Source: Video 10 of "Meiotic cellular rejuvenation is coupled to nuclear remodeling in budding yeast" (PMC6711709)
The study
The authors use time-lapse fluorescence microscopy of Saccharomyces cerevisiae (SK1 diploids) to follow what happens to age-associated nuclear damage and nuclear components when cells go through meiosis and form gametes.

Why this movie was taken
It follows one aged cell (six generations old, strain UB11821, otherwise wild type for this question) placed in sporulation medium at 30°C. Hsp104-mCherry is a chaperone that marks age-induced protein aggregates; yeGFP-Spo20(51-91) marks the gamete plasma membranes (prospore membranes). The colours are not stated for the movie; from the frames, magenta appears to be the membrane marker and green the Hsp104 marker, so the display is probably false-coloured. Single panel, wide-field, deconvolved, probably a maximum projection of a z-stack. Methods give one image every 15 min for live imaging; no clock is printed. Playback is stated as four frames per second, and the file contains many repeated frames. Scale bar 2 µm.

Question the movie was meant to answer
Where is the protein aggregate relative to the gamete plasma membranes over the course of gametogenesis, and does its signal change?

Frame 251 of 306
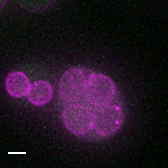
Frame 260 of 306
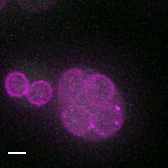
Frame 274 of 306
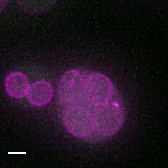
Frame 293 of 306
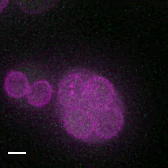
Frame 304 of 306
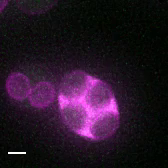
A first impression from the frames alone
Abrupt contraction of the ascus, with both channels brightening between darkened gametes about four hours after aggregate loss. Seen: within one image step the ascus loses roughly a fifth of its area. The gametes become dark and smaller-looking with wider gaps, and Spo20-channel and Hsp104-channel signals rise together between them. My notes measured gap brightness nearly doubling while each channel's total rose only about a fifth. Inference: this is mostly fluid loss or squeezing that concentrates a long-lived fluorescent lysate around compacting gametes, plus a smaller real gain. Recovery of acid-quenched GFP alone would not raise the mCherry channel equally. It is late and sudden, and the background does not explain it. My notes record the same change in another aged cell of the strain, so it may be a regular terminal step, such as ascus compaction or a permeability change in maturing gametes. Death of the ascus and autofluorescence remain open.

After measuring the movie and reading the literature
Spore sac suddenly shrinks late in spore formation
About four hours after the mother yeast cell's damaged protein clump disappears, the sac holding its four new spores abruptly shrinks by about a fifth and the leftover glowing fluid brightens between the spores; a like change appears in four of the six movies examined.

After packaging its gametes, a sporulating yeast mother dies: its vacuole bursts and proteases digest what was left outside. In this movie the excluded Hsp104 aggregate disappears at image 25. The ascus then looks nearly steady for four hours. In the last of 41 distinct images it changes at once.

The observation holds. A threshold-free outline falls 18% after five stable images; threshold outlines give 11-14%. Gaps between gametes double in brightness: Hsp104 46 to 89, membrane 119 to 235, the latter nearly clipped. Background and the neighbouring dyad stay steady. The gametes do not darken in absolute terms; they look dark by contrast.

The change is clear in 4 of 6 movies examined. Video 11 shrinks 18%, Video 1 21% and Video 3 about 32%, the last with a noisy outline. Video 12 is equivocal. Video 13 speaks against generality: its vacuole lyses and nothing contracts for 5.25 h. None of the four positive movies has a vacuole marker, so their 14-17 image lag runs from loss of aggregate, nucleolar or cytoplasmic signal, not from observed lysis.

The fluid-loss reading is the best explanation but is untested directly: depth, viability, pH and autofluorescence were not measured. A model that keeps the fluorescent lysate and halves its volume predicts doubled gaps, nearly constant gamete centres and totals up 22-30% in a maximum projection, close to the data. The first reader's extra 'real gain' is therefore not required. But the model's depth was free and its area loss is somewhat too small. In Video 1 GFP also rose slowly by about 30% before the step, so concentration is not the only process. In the same movie GFP jumps at the step while the chromatin mCherry total hardly changes, which argues against autofluorescence there. Cause, whether turgor, membrane failure or wall remodelling, is unknown.

The paper displays the state in the last panels of Fig. 6C and 6D, and I found no comment in the passages retrieved. Supplementary file 5 and several figures were not opened. Ascus compaction after mother vacuole rupture is stated in a review, PMC10890087, citing Eastwood 2012 and 2015, which I could not read.

Verdict: real, seen in 4 of 6 movies, and most likely known ascus compaction. What might be new is only its abruptness and late timing, resting on four selected movies with one exception.

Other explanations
1. pH recovery of quenched fluorescent protein as the whole cause: about 4%. mCherry channel rises as much as GFP, and the outline contracts. As a partial contributor it remains open, and Video 1's slow GFP rise before the step fits it.
2. Autofluorescence or crosstalk as main cause: about 5%. Against: in Video 1 GFP rises (+18% in mask; +24% in fixed disc) while Htb1-mCherry total changes -7 to +3% by mask. Bleed-through into the mCherry channel of Videos 10 and 11 was not tested and there is no untagged control.
3. Focus, display or exposure artefact: about 2%. Neighbour and background steady; change persists in three other movies and is in two figure panels.
4. Accidental or imaging-induced death: about 8%. Similar lags in four movies and a neighbour that did not shrink at the same moment speak against it, but viability is unknown, movies are selected, and Video 13 never shrank.
5. New protein synthesis: below 1%.

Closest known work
PMC10890087 (opened): review stating that spore maturation involves rupture of the mother vacuole, 'leading to digestion of incompletely developed spores and compaction of the ascus', citing Eastwood 2012 and Eastwood and Meneghini 2015. Same: ascus compaction as part of maturation. Left over: the lag, one-image abruptness and retained fluorescent lysate, which that passage does not give.
PMC6711709 (opened): source; displays the state without comment found.
PMC8562846 (opened by keyword): vacuolar lysis degrades retained ER; no compaction in passages read.
Not read: Eastwood 2012 and 2015 (not found by search), which may already give the timing; PMC3213374 (not in the open collection).

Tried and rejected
Intensity-threshold outlines were unreliable when brightness changed (Video 1's even grew; the main movie's Hsp104-channel outline fell 23%), so the steepest-edge outline was used. A required 'real gain' was rejected by the projection model, though a slow gain before the step is seen in Video 1. Absolute darkening of gametes was rejected for this movie. Video 12 shows transient diffuse Vph1 brightening without a clear gap pattern and was not counted.

